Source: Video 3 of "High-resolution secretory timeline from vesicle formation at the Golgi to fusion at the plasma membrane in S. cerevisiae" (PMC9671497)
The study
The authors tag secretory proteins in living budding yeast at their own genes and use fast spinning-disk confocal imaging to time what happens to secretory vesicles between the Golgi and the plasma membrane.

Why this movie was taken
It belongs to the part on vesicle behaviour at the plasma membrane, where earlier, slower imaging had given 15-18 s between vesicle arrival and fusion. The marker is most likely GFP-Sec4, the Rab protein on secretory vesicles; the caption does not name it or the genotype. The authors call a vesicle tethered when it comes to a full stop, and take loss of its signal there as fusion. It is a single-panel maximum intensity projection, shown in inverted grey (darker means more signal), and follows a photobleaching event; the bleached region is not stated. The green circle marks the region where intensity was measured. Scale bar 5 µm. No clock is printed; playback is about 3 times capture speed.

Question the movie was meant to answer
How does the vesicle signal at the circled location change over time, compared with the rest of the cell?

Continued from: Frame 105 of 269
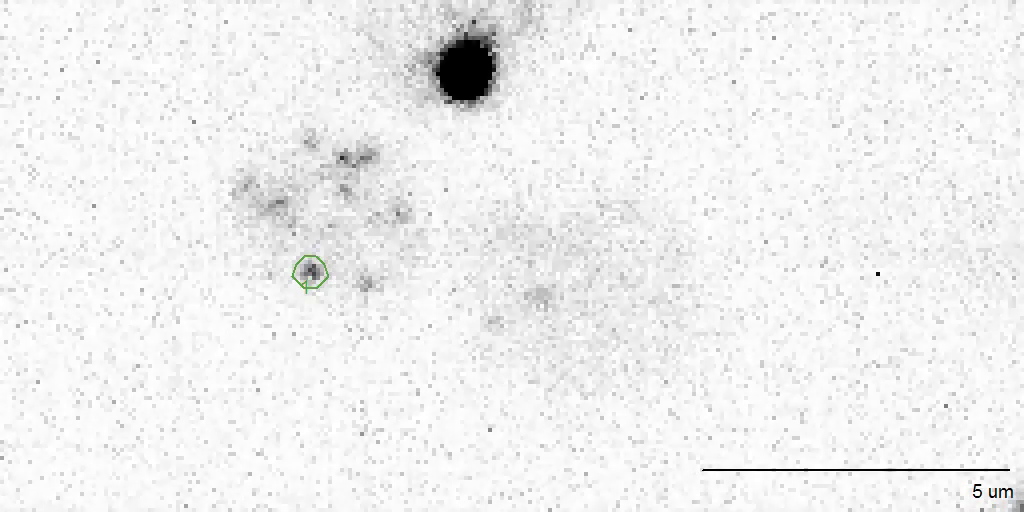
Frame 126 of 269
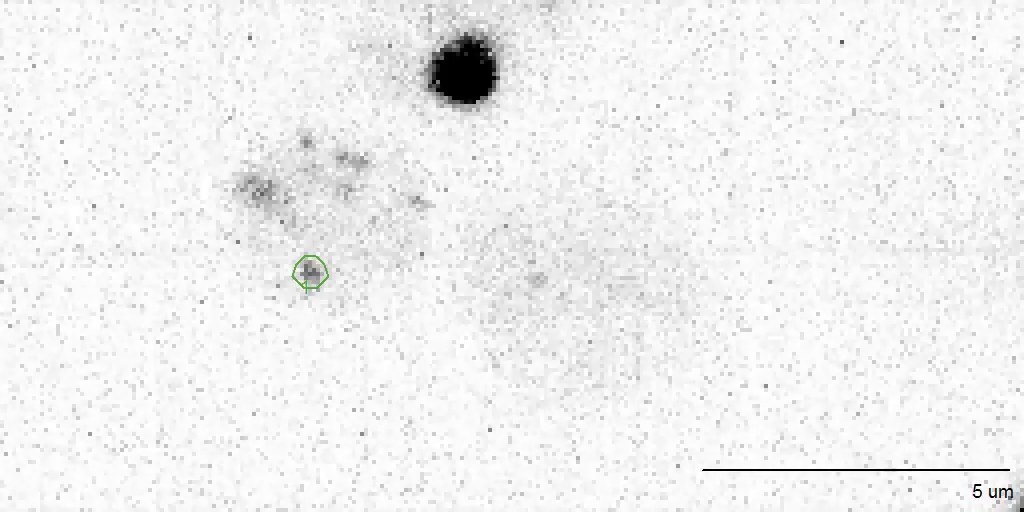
The earlier visitor has probably fused. Its spot, about 0.9 µm along the cortex from the circle, halves again by frame 108, is only a trace at 110-112 and is at background from about 116 to 126, a deeper and longer loss than any previous dip. It had barely moved since about frame 58, and the circled spot persists alongside it, so general bleaching is unlikely. Loss of Sec4 around fusion fits, though release and movement in depth cannot be excluded. Because the fade is spread over several time points, the moment can be placed only at about frames 107-110.

The circled vesicle stays tethered-looking, within about a pixel throughout. It is paler at 126, within its usual flicker, so no fusion there yet.

The patches at the edge away from the mother condense into one darker group, while the pair nearest the small bud holds. On the mother-facing side, the spot from 105 is lost by 112; a spot seen nearby at 123 shifts about 0.25 µm by 126, probably a new or returning mobile vesicle.

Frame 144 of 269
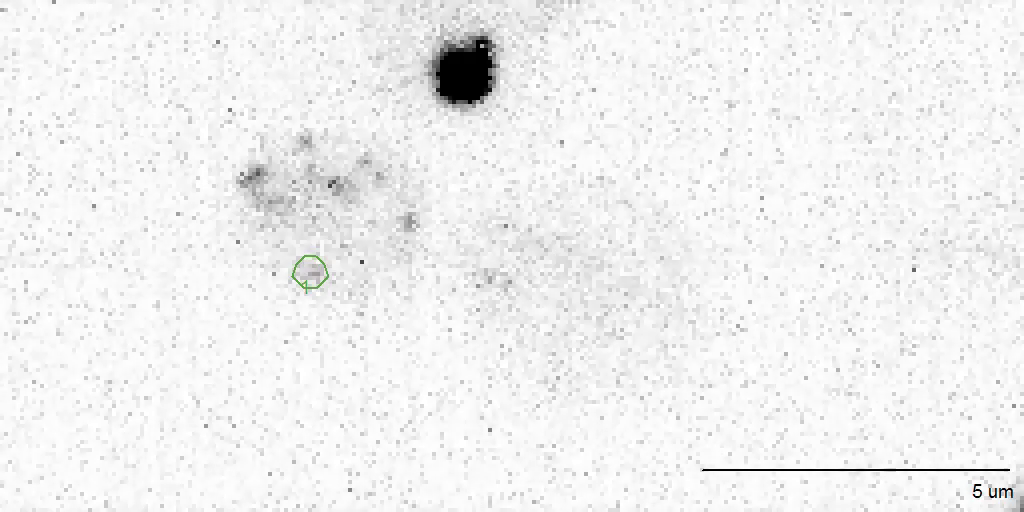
A vesicle at the circled site has probably fused. The spot stays compact, dark and within about a pixel of its place through frame 138, somewhat paler from 134, then drops in one time point to about half by 141 and holds that pale level through 144. Other spots in the bud persist and no matching spot appears alongside, so bleaching or a short slide along the cortex is unlikely. Sec4 leaving the membrane around fusion fits best, but release in depth remains possible, and the loss must outlast earlier dips. The signal left behind is close in strength and place to the faint vesicle that occupied the site before frame 76, so one vesicle may have fused while an older one is still held.

The pair nearest the small bud merges into one spot by 135 and separates, fainter, by 144. That weakens my tethering reading for both. The mother-facing vesicle creeps about 0.5 µm along its side of the bud by 141, slower than the earlier runs, perhaps by constrained diffusion. In the neighbouring small bud, a spot juts from the saturated mass at 144, consistent with continuing exchange.

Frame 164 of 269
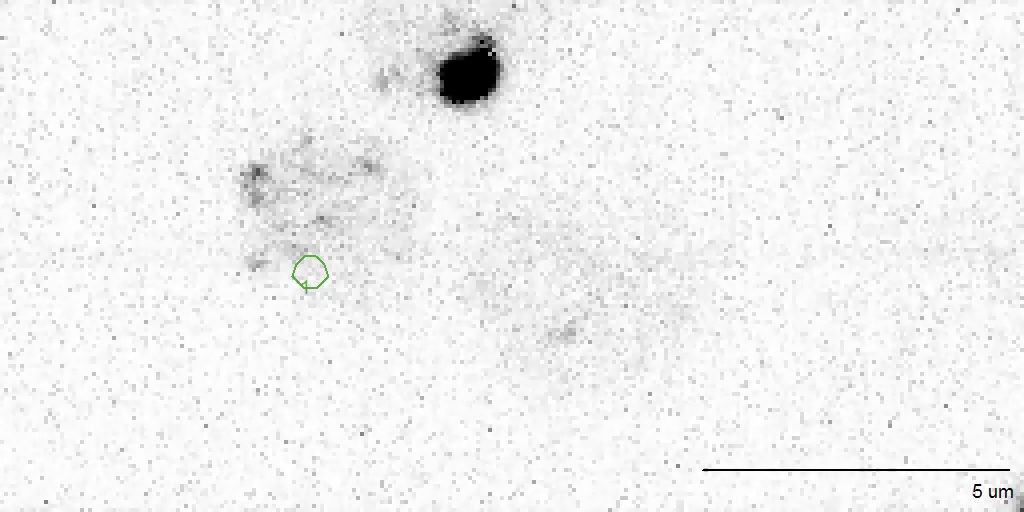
The circled signal is now lost lastingly, which strengthens the case for fusion. The pale remainder left at 141 holds steady through frame 146, then drops to little above background by 150-151 and reaches it by 164. Two vesicles fusing in turn, the brighter at 139-141 and a fainter one at 148-150, would explain the two drops, but partial loss of Sec4 from a single vesicle would too. The far-edge cortical group persists and nothing is seen sliding away from the circle, so bleaching or movement along the cortex is unlikely; release in depth remains possible.

Elsewhere, the mother-facing vesicle stretches inward at 147 and is gone by 151, and the dark central spot fades over the same interval. Both were mobile or unsteady, so dispersal or movement in depth is as likely as fusion. A faint spot appears at the bud edge about 0.9 µm from the circle from about 155-159 and is steady at 161 and 164, probably a new arrival.

Near the saturated small bud, faint signal extends outward by 157 and leaves a spot about 1.3 µm from its centre, perhaps vesicles or a Golgi element in its mother.

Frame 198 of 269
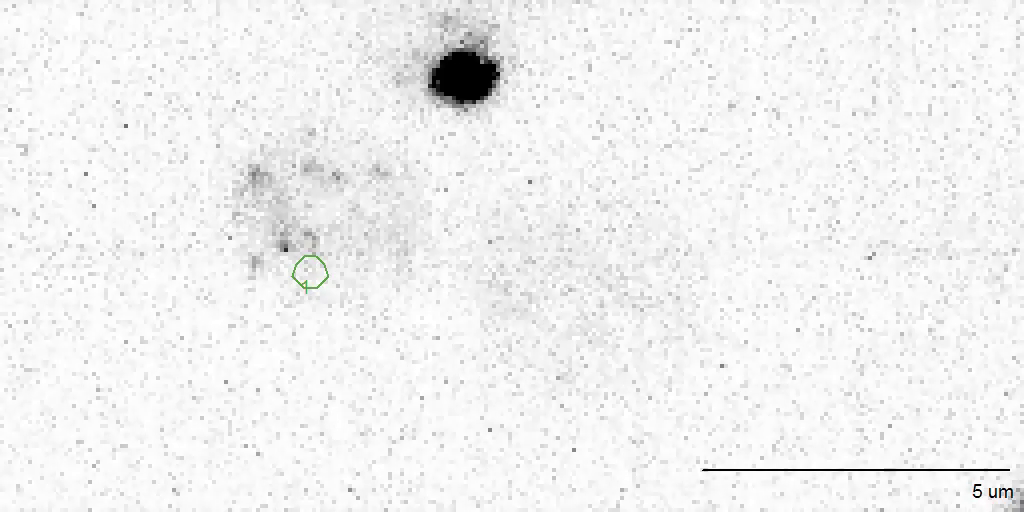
The circled site stays at background through frame 198 while vesicles sit close by, so its loss is lasting and local. This supports fusion between about frames 139 and 150, though release in depth is still possible.

The edge vesicle about 0.9 µm away is now a tethering candidate. It keeps its place from 164 to 198, dipping at 170 and recovering, with no sign of fusion. A second spot, about 0.6 µm from the circle, appears at 168-170, fades at 175 and recurs from 181. That may be repeated visits or one vesicle moving in depth. A faint band joins it to the far-edge group, which weakens by 198, so vesicles may be moving along a shared actin track, though no single one can be followed.

In the mother, the 164 spot is gone by 170. Near the small bud, the outlying spot shifts about 0.3 µm budward, then disappears by 181, with no entry seen. The bud's projection is withdrawn by 198, so its pool is still rearranging.

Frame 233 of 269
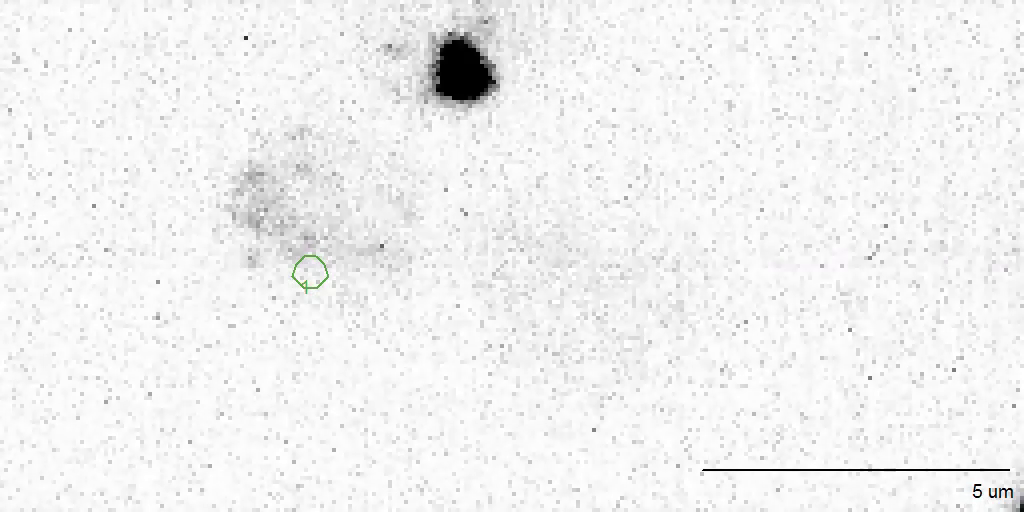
The bud's fluorescent vesicles are giving way to haze, and no vesicle has stopped at the circled site, so its loss of signal still reads as lasting. The distinct spots along the side facing the small bud fade gradually between about 215 and 233. The far-edge group broadens into a diffuse patch over the last two time points. Fusion without equal replacement would thin the spots, but dispersal, movement in depth and bleaching from imaging could contribute; the mother's haze also looks slightly weaker.

The edge vesicle about 0.9 µm from the circle keeps its place, darkens at 215-221, then is faint at 233. Its hold supports tethering, but one dip does not show fusion. The two spots beside the circle draw together into one patch at its inner edge by 221, which fades from 227, so they were probably mobile rather than firmly tethered.

The small bud's mass still changes shape, and faint spots come and go around it, probably vesicles or Golgi elements in its mother; none is seen entering.

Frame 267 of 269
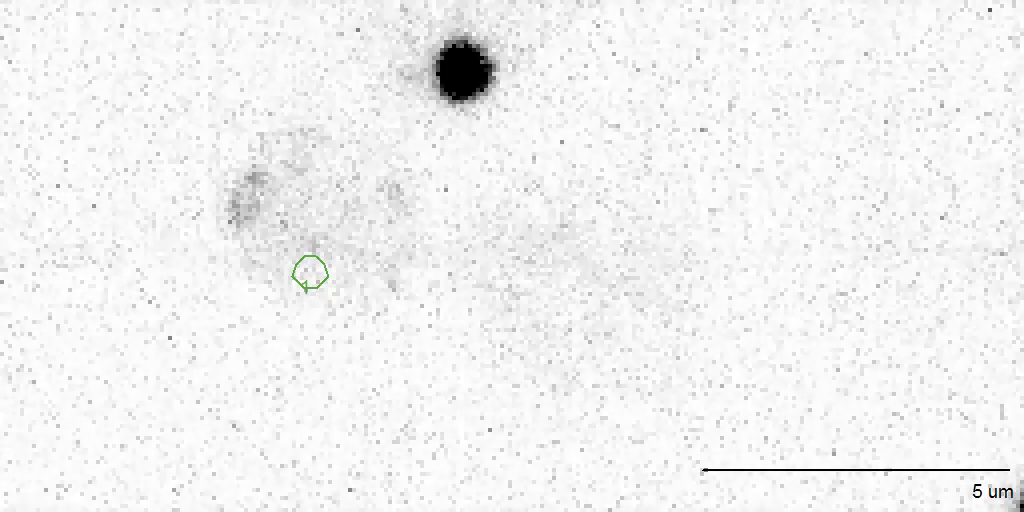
The circled site ends without a replacement vesicle: it stays at background through frame 267, more than 100 frames after the last of its signal went at about 150. That local, lasting loss, in drops at about 141 and 150 after a stationary hold from about 76-85, supports tethering followed by fusion, although release in depth was never excluded. Faint signal recurs at the circle's inner edge from 239 to 261, so vesicles still visit nearby membrane without stopping in the circle.

The edge vesicle about 0.9 µm away may now have fused. It holds within about a pixel through 261, dimmer at 242-252 with a partial recovery at 260, then fades to near background over 263-267. So gradual a loss, on a spot already weakened, could also be bleaching from imaging or another dip.

The far-edge group draws toward the cortex by 256-261 and lies along it at 267, probably vesicles gathering at a preferred secretion zone. The small bud's mass loses its projections by 250 and stays round, as it has before, so its vesicles are again tightly clustered.

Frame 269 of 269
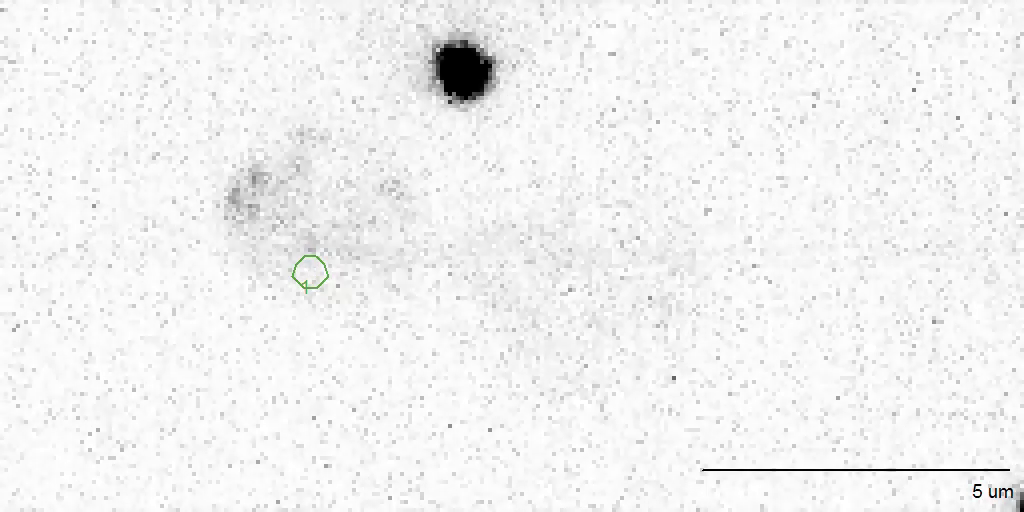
The bud ends with its remaining fluorescent vesicles gathered mainly at the cortex away from the mother, and little else changes in this one new time point (frame 268 repeats 267). That group keeps its place while the circled site stays empty, so membrane that held a bright vesicle for some 55-65 frames, and a fainter signal until about frame 150, has no vesicle held there at the end. The edge vesicle about 0.9 µm away has not returned. Another time point without it slightly favours a lasting loss over a dip, but the movie stops too soon to decide.

Faint signal lies inward of the circle and a weak spot on the bud's mother-facing side is lost, both within the usual flicker. The small bud's pool stays tightly clustered.

Overall, the circled signal rose by delivery in steps, held, and fell locally in steps while other vesicles persisted. Tethering followed by fusion explains this best, though the uncertain arrival and possible second vesicle leave the duration approximate.

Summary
Budding yeast grow by sending Golgi-derived vesicles into the bud. In known work, Myo2 carries them along actin, the exocyst tethers them, and SNAREs fuse them, with Sec4 (the probable marker) leaving around fusion. Times here are frame numbers, because no clock is shown and some frames repeat. At the stated threefold playback, and if the file runs at about 30 frames per second like its companions, one frame is about 0.1 s.

The large bud began with dense vesicle pools. Its fluorescence began to fall at frame 8 and was bleached by frame 9 while the mother kept its haze. Diffuse signal then returned, probably as unbleached Sec4 spread from the mother. A faint patch returned to the circled site by frame 31. Clear vesicle deliveries followed from about frame 36, and one paused at the circle at 44-46 before moving on. A brighter vesicle stopped there by 76-80, and another probably joined at 83-85. The signal held its place, fell to about half by 141, stayed level through 146 and was nearly gone by 150-151. A neighbouring vesicle, nearly stationary from about 49-58, was lost at about 107-110. After about 215, the bud's spots thinned to haze and a far-edge group. The mother's haze lost about two thirds of its post-bleach signal, and the haze around the untouched small bud fell similarly, so imaging bleaching contributed.

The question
The circled signal vanishes with the rest of the bud's at frames 8-9, then shows only faint or passing spots until a vesicle stops there at 76-80. The signal rises again at 83-85, stays within about a pixel despite dips, drops in one time point by 141, holds a pale level through 146, drops again by 150 and is at background from about 162 to 269. Other bud spots persist through the loss (frames 144 and 164), so it is local, not general bleaching. The movie answers the signal question clearly but the fusion question only partly: tethering then fusion fits best, perhaps of two vesicles in turn, but release in depth is possible. The bright signal lasts about 55-65 frames, or 70-75 from the first bright arrival to the loss of the remainder. That is roughly 5-8 s under the timing assumption above, shorter than the earlier 15-18 s.

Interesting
1. Vesicles regather at the cortex opposite the mother, where the dense patch lay before bleaching (frames 1, 144, 269). This could be a lasting secretion zone. I am fairly confident of the location, less of its cause, since bleached vesicles may reload Sec4. Imaging it with Sec3 or Bni1, and after brief latrunculin treatment, would test this.

2. One vesicle pauses at the circle at 44-46, then settles about 0.9 µm away until it is lost at about 107-110, a hold of about 60 frames, much like the circled one. Vesicles may sample sites before stable capture. I am moderately sure, since its identity is inferred between frames. Faster two-colour imaging with an exocyst subunit, in normal and weakened exocyst mutants, could show whether pauses lack exocyst.

3. The neighbouring small bud's dense pool repeatedly extends and loses projections (frames 9, 80, 144) and ends round. Vesicles may exchange with it in bursts. The shape changes are clear, but saturation hides the exchange. Lower exposure with photoactivatable Sec4 could measure entry and exit.

